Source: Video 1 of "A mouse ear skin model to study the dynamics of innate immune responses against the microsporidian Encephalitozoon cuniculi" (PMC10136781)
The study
The authors inject fluorescent spores of the parasite E. cuniculi into the ear skin of living, anaesthetised mice and use intravital confocal imaging to follow phagocytes and parasites over time.

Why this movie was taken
It is the control, with PBS and no spores injected into the ear dermis through a fine 34G needle (2 µl per site). The mice are LysM-EGFP reporters: phagocytes, in particular neutrophils and monocytes/macrophages, express EGFP (green). Spores in the infected mice are labelled blue with Calcofluor White; none were injected here. The paper notes that epidermis and hair follicles can be autofluorescent. Single panel, spinning-disk confocal, average projections of z-stacks. The printed clock (h:min after injection) runs from 03:50 to 04:10. The caption gives 19 s between stacks, but 19 frames over 20 min suggests about 67 s per frame, so the frame interval is unsure. Scale bar 50 µm.

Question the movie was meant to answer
What do EGFP+ phagocytes do at the injection site after PBS alone, in number, position and movement?

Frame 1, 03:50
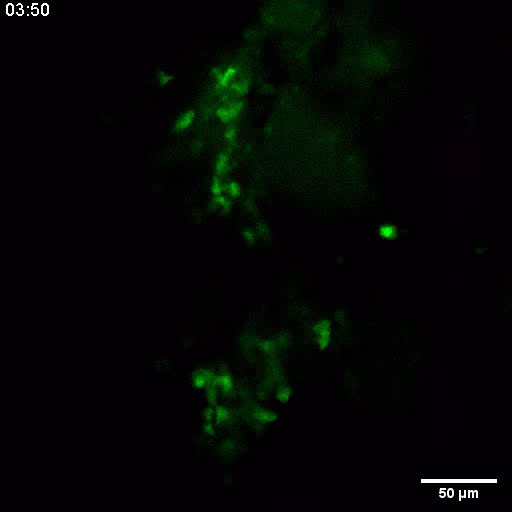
The dermis of the mouse ear is a thin sheet of collagen threaded with small vessels, hair follicles and resident macrophages. Needle entry and fluid pressure damage cells even when the fluid is sterile. In other skin-injury models, damage signals and chemoattractants such as LTB4 and CXCL2 draw neutrophils out of venules within minutes to hours, with monocytes generally following later. LysM-EGFP reports these cells without firmly separating them, although in mouse ear skin neutrophils express it strongly and resident macrophages weakly (PMC4363629). With no spores here, the movie tests how much recruitment and crawling the injection alone provokes.

Nearly four hours after PBS, EGFP+ phagocytes are present but patchily distributed. Many are packed into a column about 90 µm long and a second, looser group roughly 50 µm away, while a few sit alone and most of the surrounding dermis lacks signal. The column could follow a vessel, follicle edge or needle track, but none of these is labelled. Elongated and irregular outlines suit cells crawling or wedged in matrix; the isolated, compact, bright cell, about 10 µm across, is probably a rounded neutrophil or monocyte. The broad dim haze beside the column is probably follicle or epidermal autofluorescence. One frame cannot show whether the cells are arriving, patrolling or settled.

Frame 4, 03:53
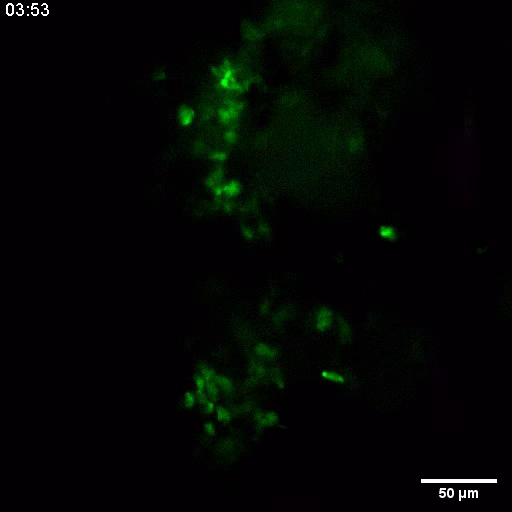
The phagocytes are active rather than settled, even without a parasite. In three minutes the cells of the looser group reshuffle and change outline, and a faint cell apparently travels about 30 µm from outside to join its edge, brightening as it comes. That is roughly 10 µm/min, a pace typical of neutrophils crawling through dermis elsewhere and fast for resident macrophages. Its path suggests attraction, but one track cannot show chemotaxis.

Cells in the column also remodel, yet the column holds its place, and the cell beside it rounds up with little displacement. The isolated compact cell barely moves, so tissue drift cannot explain the rest.

A bright, rod-shaped cell about 15 by 5 µm has appeared within about a minute in dermis that lacked signal. No neighbour could easily have crawled there in time, so it is probably a leukocyte squeezed in a capillary, though entry from another depth is possible.

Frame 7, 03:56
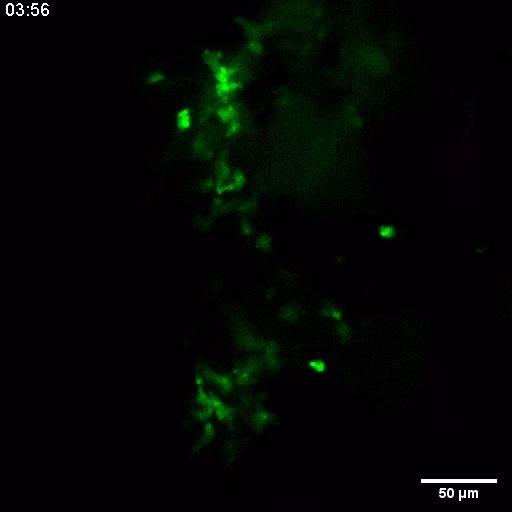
The rod-shaped phagocyte seems to change from a squeezed shape to active crawling. Within about a minute it rounds up almost in place to about 8 µm across and its total signal rises, so more of it may also have entered the imaged depth. It then moves toward the looser group at 4-5 µm/min, ending drawn out with a narrower end facing its direction of travel. It was therefore not simply being carried through in the blood. It may have lodged in a capillary and then crawled along the wall or out into the dermis, but without a vessel label, arrival from another depth remains possible. The polarised shape suggests actin-driven migration.

Other cells are not all converging. One at the column's end near the looser group moves roughly 10 µm away from the column, while cells at the opposite end push out a two-lobed body, also away from it. The cell beside the column lengthens to about 13 µm and nearly doubles in signal in the last minute, shifting only a few micrometres; flattening or a change of depth could explain that. The column brightens as it remodels, with no clear gain in cells, and the isolated compact cell still stays put. After PBS alone, this looks like local motility without a visible recruitment wave.

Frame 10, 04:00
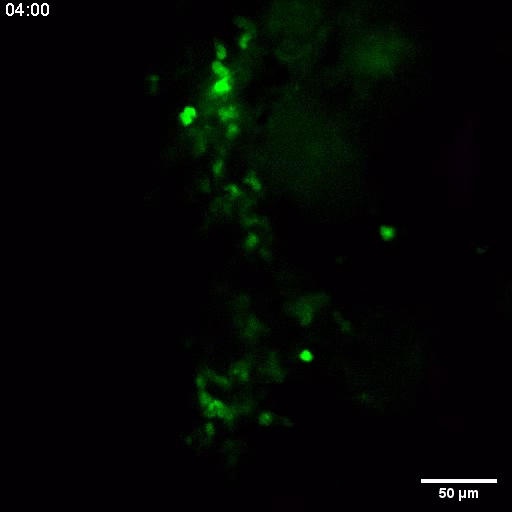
The phagocytes are moving in short bursts and pauses rather than converging on one target. The polarised migrant advances another 8-9 µm toward the looser group, mostly in the first minute or so. It then nearly stops, still outside the group, and loses its elongated shape to become a compact cell about 8 µm across. This probably reflects loss of its leading edge; the pause weakens the case for a strong attractant pulling it in.

At the group's edge, two faint cells that began nearly 30 µm apart close the gap and now touch or overlap, though the projection may hide a depth difference. Within the column, a bright loop separates into two bodies, one shifting sideways by about 10 µm, and the upper part resolves into distinct rounded cells, so crowded cells are moving apart locally. The cell beside the column becomes lobed, perhaps by blebbing or contact between cells. The isolated cell stays put, and total numbers show no clear rise.

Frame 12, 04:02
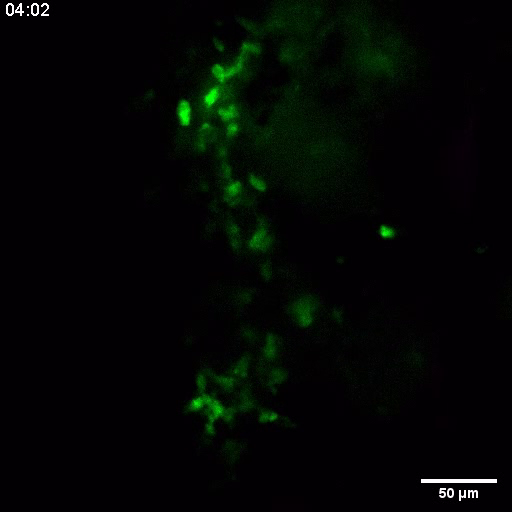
The migrant that had just paused vanishes within about a minute, with no comparable bright cell along any nearby path, while its neighbours stay visible. Its signal had held steady until then, and it had appeared just as abruptly, so it was probably inside a small vessel throughout: lodging, crawling along the wall, rounding up, then detaching into the flow. This favours intravascular crawling over the dermal entry suggested earlier, although a move out of the imaged depth or sudden lysis remains possible without a vessel label.

Elsewhere, phagocytes keep crawling locally. Cells accumulate at the column's end facing the looser group, where EGFP-covered area grows by more than a third and one faint cell edges into the gap; local crawling or a rise into the imaged depth could each supply them. The lobed cell beside the column stretches into a smooth rod about 17 by 8 µm while shifting only a few micrometres, so its lobes were probably transient protrusions. In the upper column, one bright cell draws out, then separates from its neighbour and shifts 8-9 µm; above it, a thin strand now bridges cells, either a stretched cell or several overlapping. The isolated cell stays put, and no recruitment wave is evident.

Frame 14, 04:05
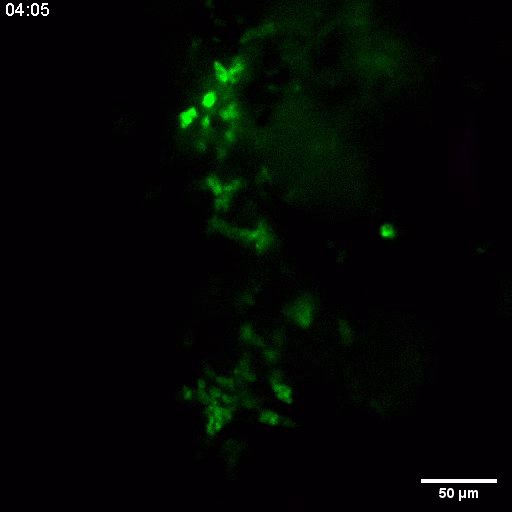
The phagocytes keep exchanging neighbours and remodelling without a shared direction, as expected for leukocytes searching locally rather than homing on a strong source. The strand bridging the upper column breaks up, leaving two bodies in a V. Its lasting only minutes favours a stretched cell or brief overlap over a fixed process.

Lower in the column, a faint body closes about 10 µm on its neighbour in the first minute; the cells there then form a roughly 40 µm bridge. That is long for one neutrophil, so several are probably aligned or overlapping. A nearby oval cell fades, probably by leaving the imaged depth.

At the looser group's edge, one cell advances about 11 µm and brightens, while a faint outlying cell covers a similar distance without entering the group. The cell beside the column goes from rod to rounder to lobed again, supporting repeated protrusion in place. The isolated cell still stays put, and cell numbers show no clear rise.

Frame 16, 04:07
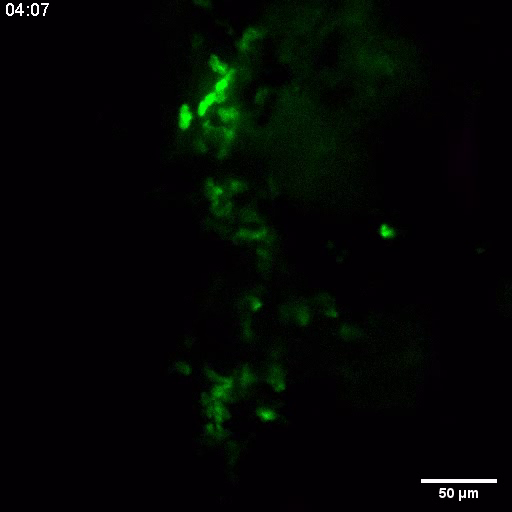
The phagocytes keep forming and breaking contacts, with some leaving neighbours as others meet, so sterile injury still shows no single focus of attraction. In the upper column, the rounded cell first pushes a short lobe toward the cell beside the column, then stretches into a rod about 17 µm long. The V-shaped pair extends toward its other end, making a roughly 30 µm chain that may follow a collagen fibre or vessel wall, neither labelled.

The lower bridge breaks into separate bodies, supporting several overlapping cells rather than one. Between column and looser group, one broad body resolves into two about 20 µm apart, probably cells separating, though a depth change could contribute. In the same gap, a faint cell drifts about 7 µm and brightens more than threefold, probably by moving into the imaged depth or rounding up. A small cell at the looser group's edge moves about 16 µm away from it, at 7-8 µm/min.

The cell beside the column returns to a smooth rod. The isolated cell changes outline slightly while its centre holds to within about a micrometre, so it is probably alive and anchored. No net influx is clear.

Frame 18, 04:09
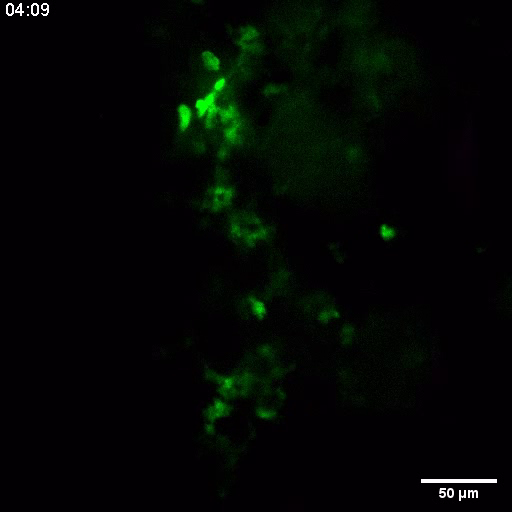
The phagocytes keep regrouping locally, and two clusters now encircle small unlabelled spaces. Below the main column, EGFP+ cells form a ring about 18 µm across and, beside it, a looser one of about 25 µm, both clearest in the last minute. Neutrophils cluster around dead cells in other sterile injuries, so these may surround debris, but a small vessel, a macrophage with a dark nucleus or vacuole, or chance overlap in the projection could look the same.

In the upper column, the chain first thickens as its rod-shaped cell shortens, then splits into a small oval and a lobed body joined by a thin strand, which weakens the idea of a fixed structure. The cell above separates first, moving about 7 µm away as a 17 µm rod, and then shortens into an oval. The cell beside the column becomes lobed within a minute, then smooth again, without migrating.

The cell leaving the looser group moves about another 18 µm outward, at roughly 8 µm/min, and fades almost to nothing, probably by changing depth. The group itself thins, while the cell brightening in the gap gains further signal but stops. The isolated cell remains anchored, and after PBS alone there is still no clear net influx.

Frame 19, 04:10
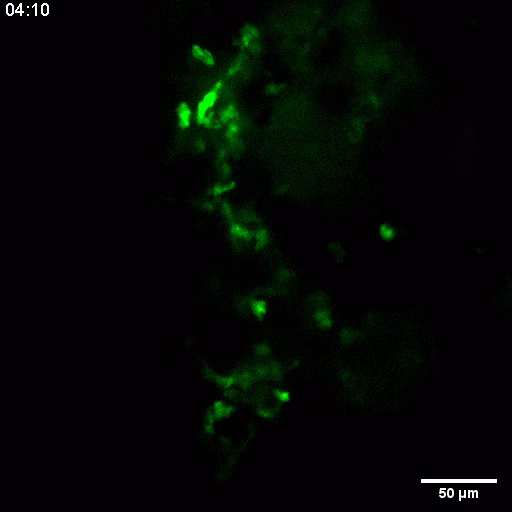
The phagocytes undo both rings within about a minute. The smaller one gives way to a thin rod about 15 µm long with a faint strand below it, and the larger one opens into two bodies. This weakens the earlier idea of cells clustering around debris or a vessel; passing cells that briefly overlapped, or one cell changing shape, fit better.

In the upper column, the small oval and lobed body rejoin as a tapered body roughly 30 µm long, probably two cells in line, with a fainter strand continuing toward the column's end. Repeated alignment along this axis hints at a guiding fibre or vessel wall, neither labelled. The cell above stretches to about 18 µm and moves another 7 µm away. One cell in the looser group brightens abruptly, probably by rounding up or changing depth, and the bright cell in the gap stays where it stopped.

The cell beside the column and the isolated cell hold position. Over these 20 minutes, PBS alone leaves phagocytes locally motile without swarming. Signal shifts between places: EGFP-covered area grows by nearly half in the upper column while the looser group loses about a quarter. The total ends about a fifth higher, so a small net gain of cells cannot be excluded, although changes of depth could also produce it.

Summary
LysM-EGFP phagocytes, probably mostly neutrophils with some monocytes or macrophages, survey the dermis by crawling, rounding up and re-extending. Needle damage can attract them even without a parasite, but this movie begins almost four hours after PBS, so their arrival is not seen. At 03:50 they form a column and a looser group, separated by a largely empty gap. Cells in both reshuffle throughout, with tracked cells moving at roughly 4-11 µm/min. A rod-shaped cell appears abruptly by 03:53, crawls toward the looser group until 03:58, pauses and vanishes by 04:01, probably within a small vessel. From 04:01 cells gather at the column's end facing the group, and from 04:06 a faint cell in the gap brightens strongly and stops. Cells repeatedly meet, align and separate; two ring-like arrangements at 04:09 are gone within about a minute. Two cells, one isolated and one beside the column, remain in place while changing shape. No lasting swarm forms.

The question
The movie answers this partly. After PBS alone, phagocytes remain patchily distributed. Between 03:50 and 04:10 EGFP-covered area rises by about a fifth, so a small net gain is possible, but overlap and changes of depth prevent exact counts. The signal redistributes: the upper column gains nearly half in area, the gap roughly doubles and the looser group loses about a quarter. Many cells move locally without a common direction, and the activity does not wane; two hold position. One field, without a pre-injection or uninjected baseline, cannot show how many cells PBS recruited earlier. Elsewhere, PBS in LysM-EGFP ear skin drew low recruitment, attributed to injection trauma (PMC7717515). For comparison, the infected site in Supplementary Video 2 gains about 60% in EGFP-covered area within six minutes, far faster than here, although one site each cannot isolate what spores add.

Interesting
1. The migrant's abrupt appearance (by 03:53), crawling and disappearance (by 04:01) could be intravascular crawling. Confidence is low to moderate, because a change of depth could look the same. Its 4-8 µm/min is slower than the roughly 17 µm/min reported for patrolling monocytes in dermal vessels (PMC5742122), so a crawling neutrophil is at least as likely. Intravenous dextran or anti-CD31, with faster full z-stacks, would locate it; Ly6G and CX3CR1 labels would help identify it.

2. The isolated cell stays within about a micrometre, and the one beside the column within a few micrometres, for 20 minutes while their outlines change. I am confident they stay put, but not why. Their strong EGFP favours adherent neutrophils, since macrophages in this reporter's skin are dimmer (PMC4363629), but cells handling debris or resident macrophages are not excluded. Ly6G, CD64 and a dead-cell dye would help separate these, and longer imaging would show whether they ever leave.

3. Upper-column cells repeatedly line up along one oblique axis (04:02, 04:07, 04:10), although individual chains break up. A collagen fibre or vessel wall may guide them. Confidence is low to moderate. Second-harmonic imaging of collagen plus a vessel label, compared with tracks in unaligned matrix, would test this.

